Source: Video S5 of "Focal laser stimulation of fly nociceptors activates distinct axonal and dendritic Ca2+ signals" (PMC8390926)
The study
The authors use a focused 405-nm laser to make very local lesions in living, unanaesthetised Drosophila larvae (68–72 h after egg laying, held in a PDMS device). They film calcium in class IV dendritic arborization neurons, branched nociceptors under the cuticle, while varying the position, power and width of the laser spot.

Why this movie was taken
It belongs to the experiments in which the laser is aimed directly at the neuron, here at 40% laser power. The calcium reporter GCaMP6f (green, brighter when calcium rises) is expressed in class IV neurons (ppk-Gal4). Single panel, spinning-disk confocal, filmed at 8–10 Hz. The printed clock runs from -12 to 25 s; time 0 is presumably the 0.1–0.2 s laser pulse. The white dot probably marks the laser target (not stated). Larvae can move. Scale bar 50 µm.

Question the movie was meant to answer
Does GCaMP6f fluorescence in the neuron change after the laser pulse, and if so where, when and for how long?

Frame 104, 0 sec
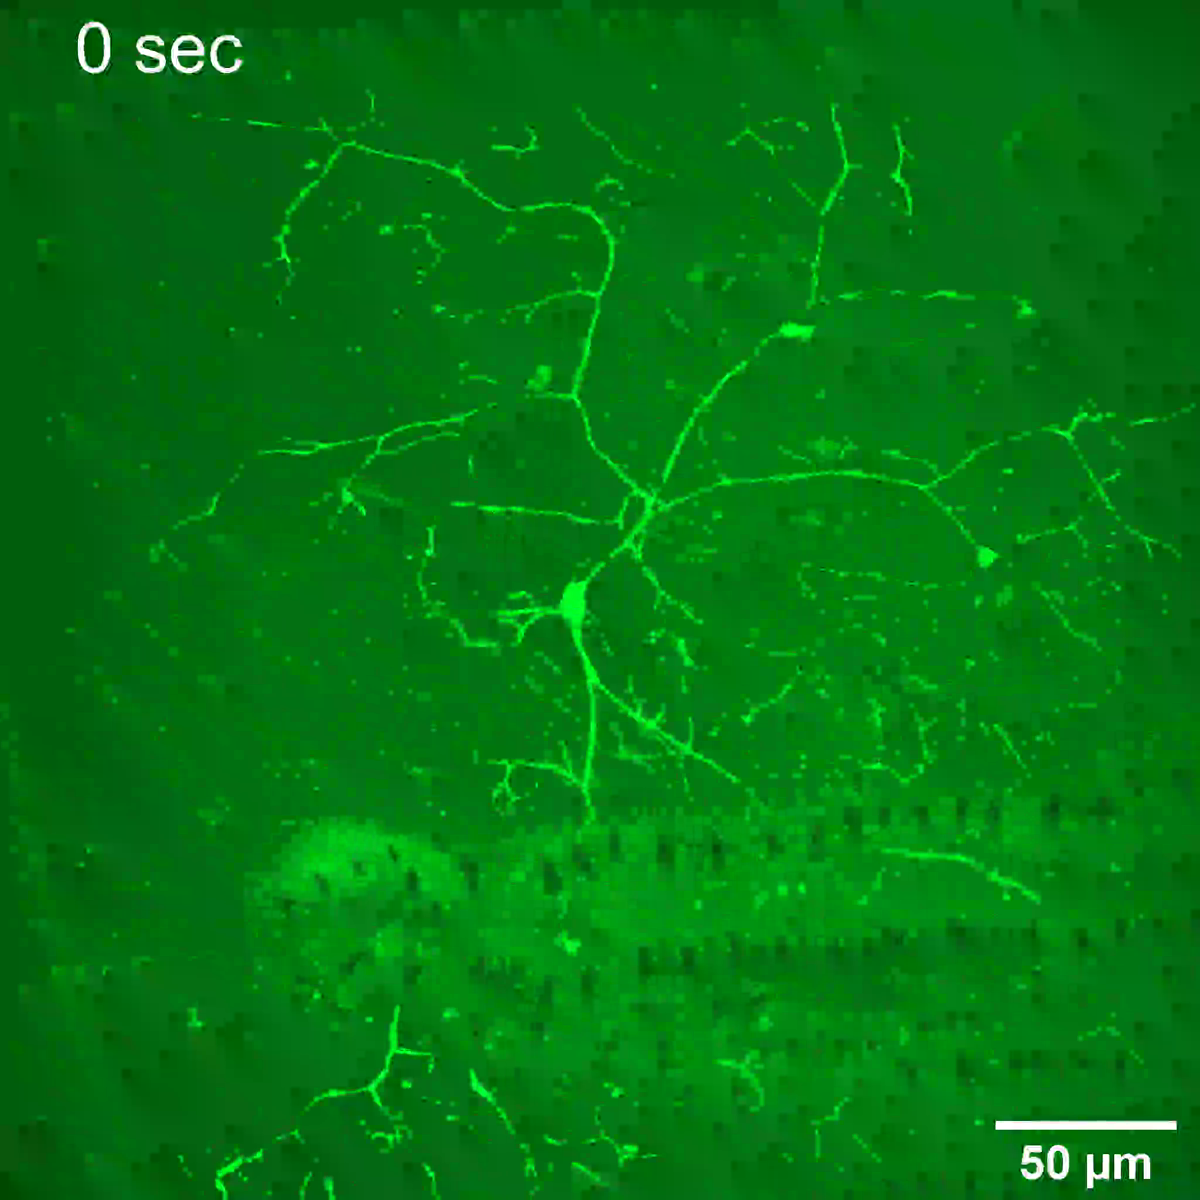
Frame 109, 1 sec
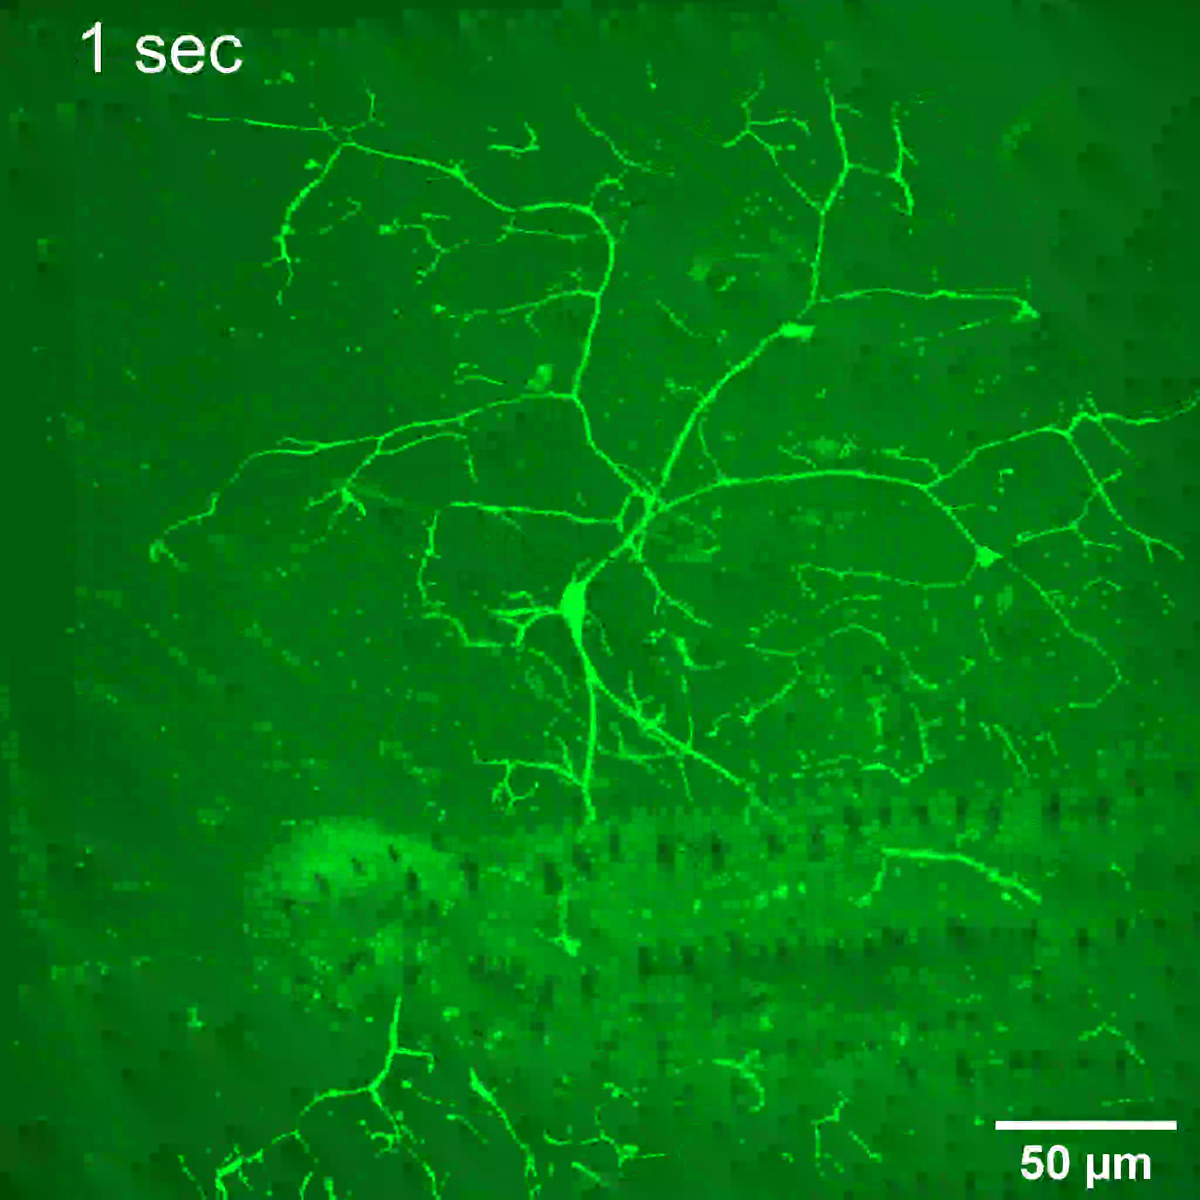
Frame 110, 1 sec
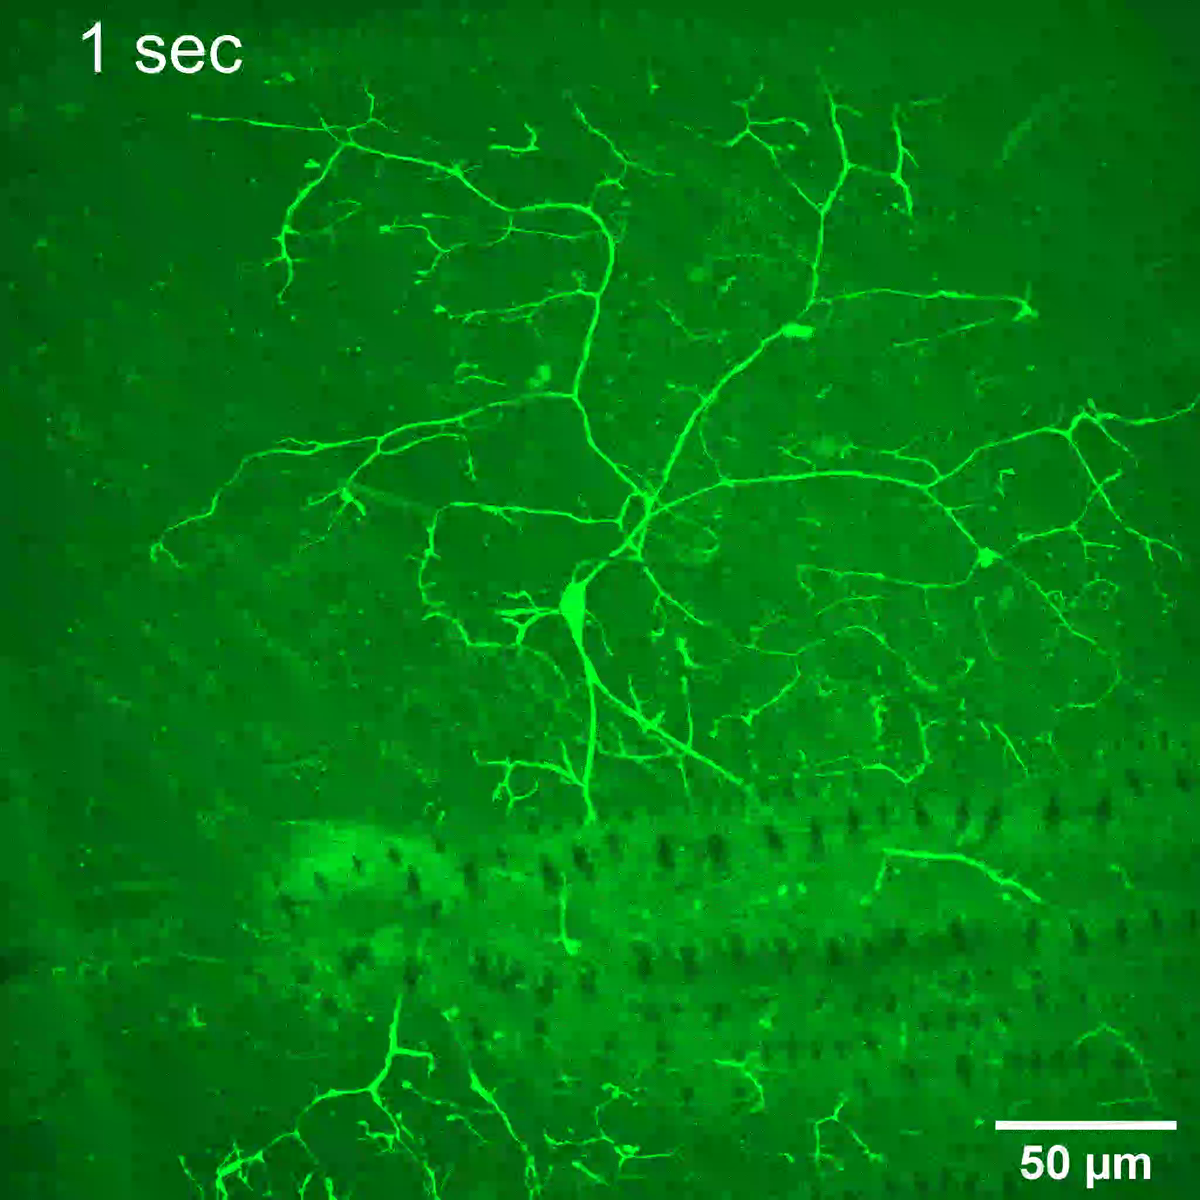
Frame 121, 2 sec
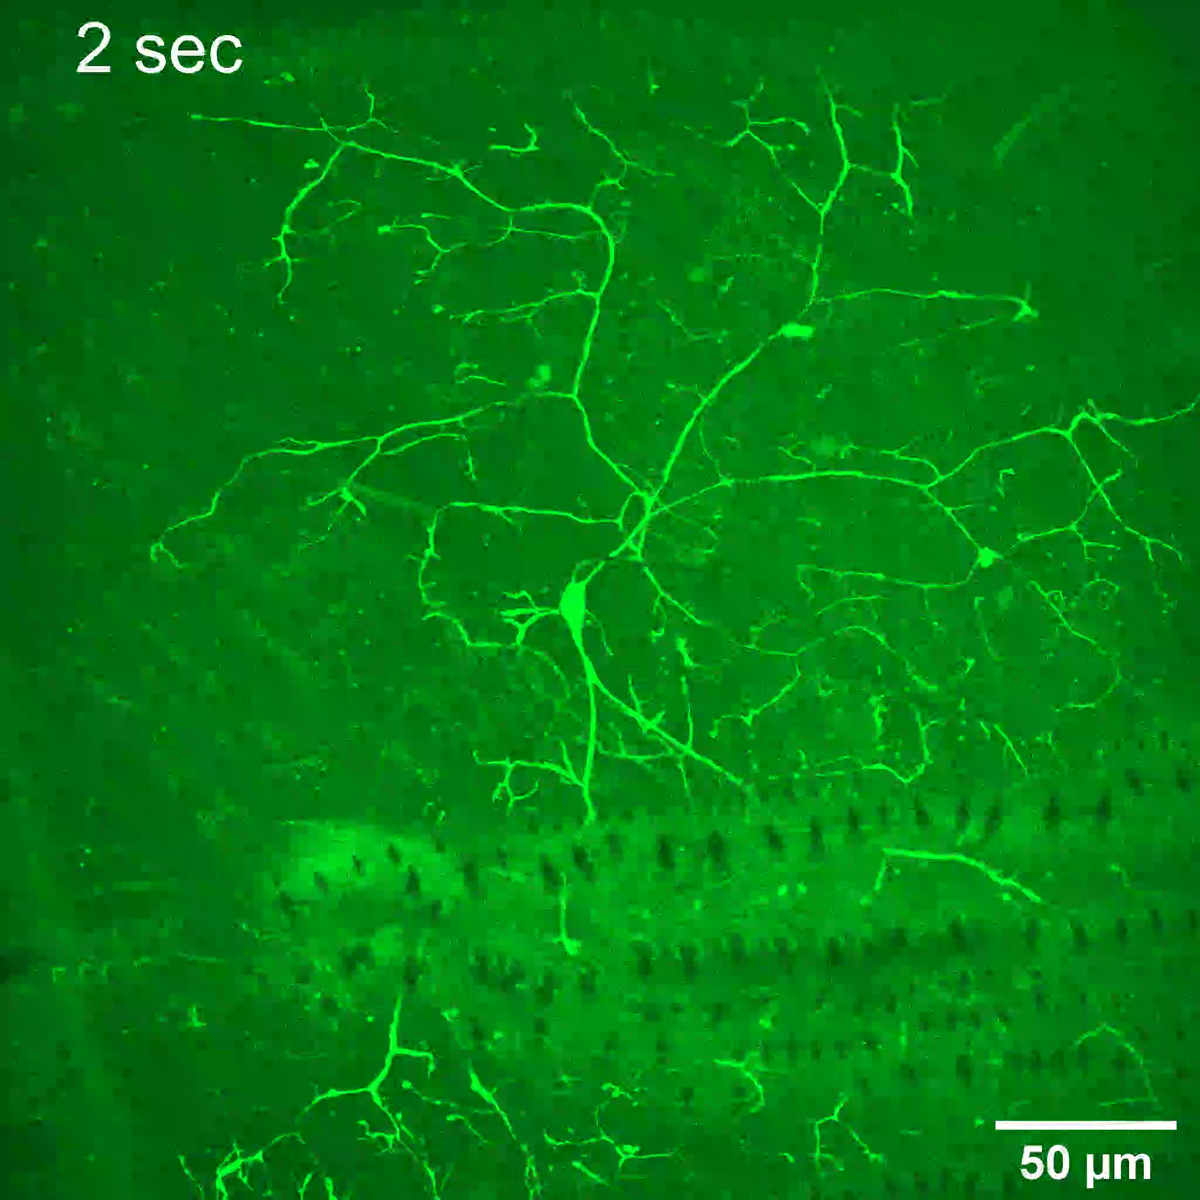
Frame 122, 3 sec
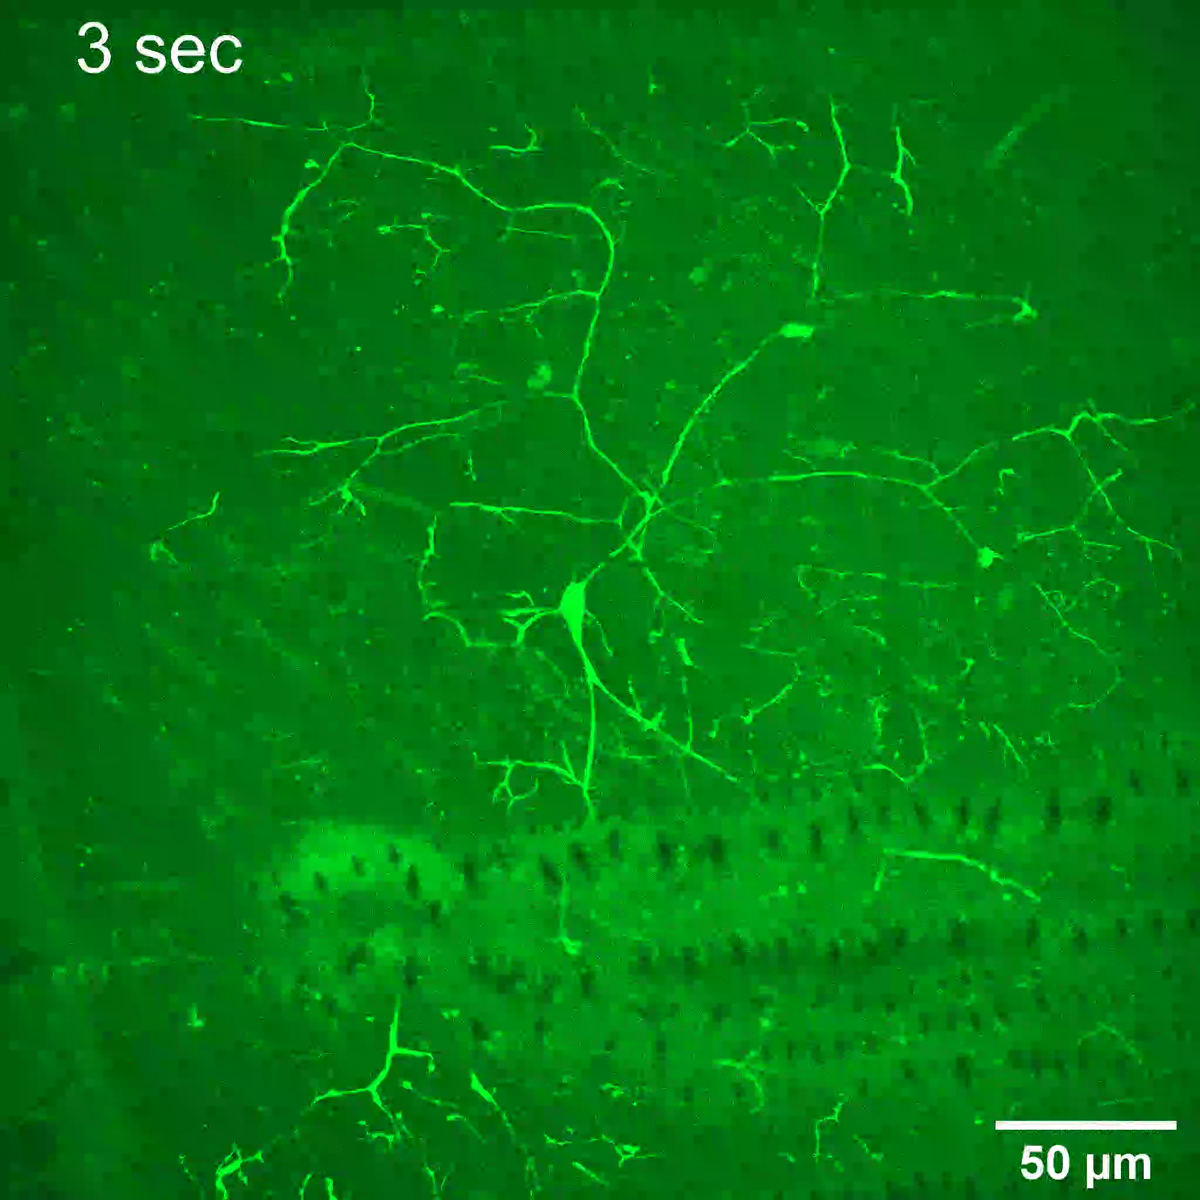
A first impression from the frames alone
Dendrites across the denticle belt respond with the targeted neuron but recover more slowly, so a second nociceptor may be co-activated. Seen: the Y-shaped branch and its finer twigs brighten within a frame or so of the targeted arbor. They stay bright after the main arbor has faded (frames 146-173) and approach rest only around frames 207-230. No dendrite can be traced continuously across the belt to the target. Known: class IV neurons tile, so branches across a segment boundary often belong to a neighbour. Inference: if so, a pulse on one cell body recruits a second nociceptor, through scattered 405-nm light, a diffusible damage signal, shared mechanical strain or a central/electrical route. Near-simultaneity favours light or strain over diffusion. One cell with regionally different clearance remains possible. The early frames are coarse, so the exact order is uncertain.

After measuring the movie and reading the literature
Far branches may be the same nerve cell
After a laser pulse on one larval pain-sensing neuron, branches beyond a row of skin teeth light up together with the main tree and one thick Y-shaped branch fades late; one movie cannot show whether they belong to the same neuron, which is somewhat more likely, or to a second one.

Do branches beyond the denticle belt belong to the targeted nociceptor, or did a second one respond? The test that would decide this, a stack or label showing whether they join the target, does not exist here, and my tracing across the belt could not tell a link from chance.

What is seen: in this single event, 18 of 18 regions on both sides of the belt reach half of their peak at frames 104-105. The brightening is not an artefact of drift. Slow recovery is narrower than first described: 2 of 4 segments of the Y fade clearly late, while the other beyond-belt segments have a median like the target's arbor (0.10 against 0.14 left at frame 146, p=0.71). Two of 13 matched target-side segments are as slow.

Two measurements went against a one-cell reading. At frame 103, 7 of 24 beyond-belt segments but 4 of 120 above-belt segments had already risen to 0.2 of peak. This lead of at most one frame follows a white-out, and the threshold was chosen afterwards, but neither resting brightness nor uneven recovery of the picture explained it. And the Y stays slow when clipped pixels are left out.

Other measurements favour one cell. In mmc7, the one comparable movie, a trunk crosses the belt and arborises beyond it as part of the target, rising and decaying with it. In two of two movies with neighbouring cells in view, 80% power lit the target's arbor while seven neighbours did not visibly brighten. Four could be measured and stayed near rest apart from small rises during movement. That excludes a strong arbor-wide response in those cells, not a weak one, and the geometry differs.

The source paper reports near-simultaneous rises across one cell's dendrites (Fig 5C) and shows unlit neighbours (Fig 1D). Its Fig 3B also shows some dendritic responses without contact, chiefly with the wider spot. An earlier study found an arbor-wide calcium transient after heating the soma.

I put one neuron, with its trunk hidden under the belt, at about 57%, and a second responding neuron, wholly or for the Y group, at about 35%; the narrower novel case is 30%. Any cause of recruitment is untested. A labelled single cell, or raw frames around the pulse, would settle identity and order.

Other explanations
1. A second nociceptor is co-activated, wholly or for the Y group alone: about 35%. For: no continuity seen; one-frame lead; slow Y that survives removal of clipped pixels; tiling (established knowledge). Against: 7 neighbouring cells in 2 movies at 80% do not visibly brighten. Only 4 of the 7 could be measured usefully (topR and R in mmc2; R1 and R2 in mmc3). Above-threshold area, rest to frames 103-112: topR 11.9 to 11-14%, R 10.1 to 9-10% (4.8 in one badly tracked frame), R1 5.8 to 6-6.5%, R2 9.1 to 9.5-10%. Against that reading: topR rose briefly to 14-16% during movement, R2 reached 12.3% at frame 134 (match 0.46), R1 contrast rose 56 to 78 at frame 108, and a repeat with a smaller template tracked R1 badly. So small neighbour responses are not excluded; arbor-wide ones like the target's are.
The mechanism of any recruitment (light, strain, diffusion, central route) is untested. A one-frame lead is not what slow diffusion from the target predicts.
2. Codec or flash artefact creates the early lead: possible, about 50%; two specific checks did not show it.
3. The whole brightening is artefact, drift or focus: under 3%; the field is stationary and the signal lasts seconds.
4. Display clipping creates the slow Y: tested and not supported.

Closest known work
PMC8390926 (source, opened): same preparation; near-simultaneous rise across one cell's dendrites; unlit neighbours in Fig 1D. Differs: no comment on beyond-belt branches.
PMC4786431 (eLife 2016, opened): nearest outside paper. Infrared heating of a class IV soma raises dendritic calcium simultaneously near and far, all-or-none; decay is slower in the dendrite containing the focus when a dendrite is heated. Differs: heat, and slow decay at the focus rather than far away.
PMC12068870 (abstract only): epidermal stimulation activates nociceptors; a possible indirect route.
Left as new: only the unproven possibility that a neighbouring cell's dendrites respond too; my searches, which were limited to titles and abstracts, found no report of it.

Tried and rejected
Minimum-cost path from the Y to the target: not discriminating. Frame-by-frame ridge of the faint streak: dominated by denticles. Large and smaller boxes on neighbours: 3 of 7 cells (mmc2 L and top, mmc3 L) unusable after movement; L read 18.5% at frame 104 and top 12.3% at 104 with matches 0.60 and 0.49, which I do not count either way. The targets in mmc2 and mmc3 were also tracked poorly (0.35-0.8), so their rise rests mainly on the images. Clipping as the cause of the slow Y, offered in my first draft: rejected. My first draft also dismissed the early lead as coarse frames; the two checks run since did not explain it, so I raised the second-cell probability.

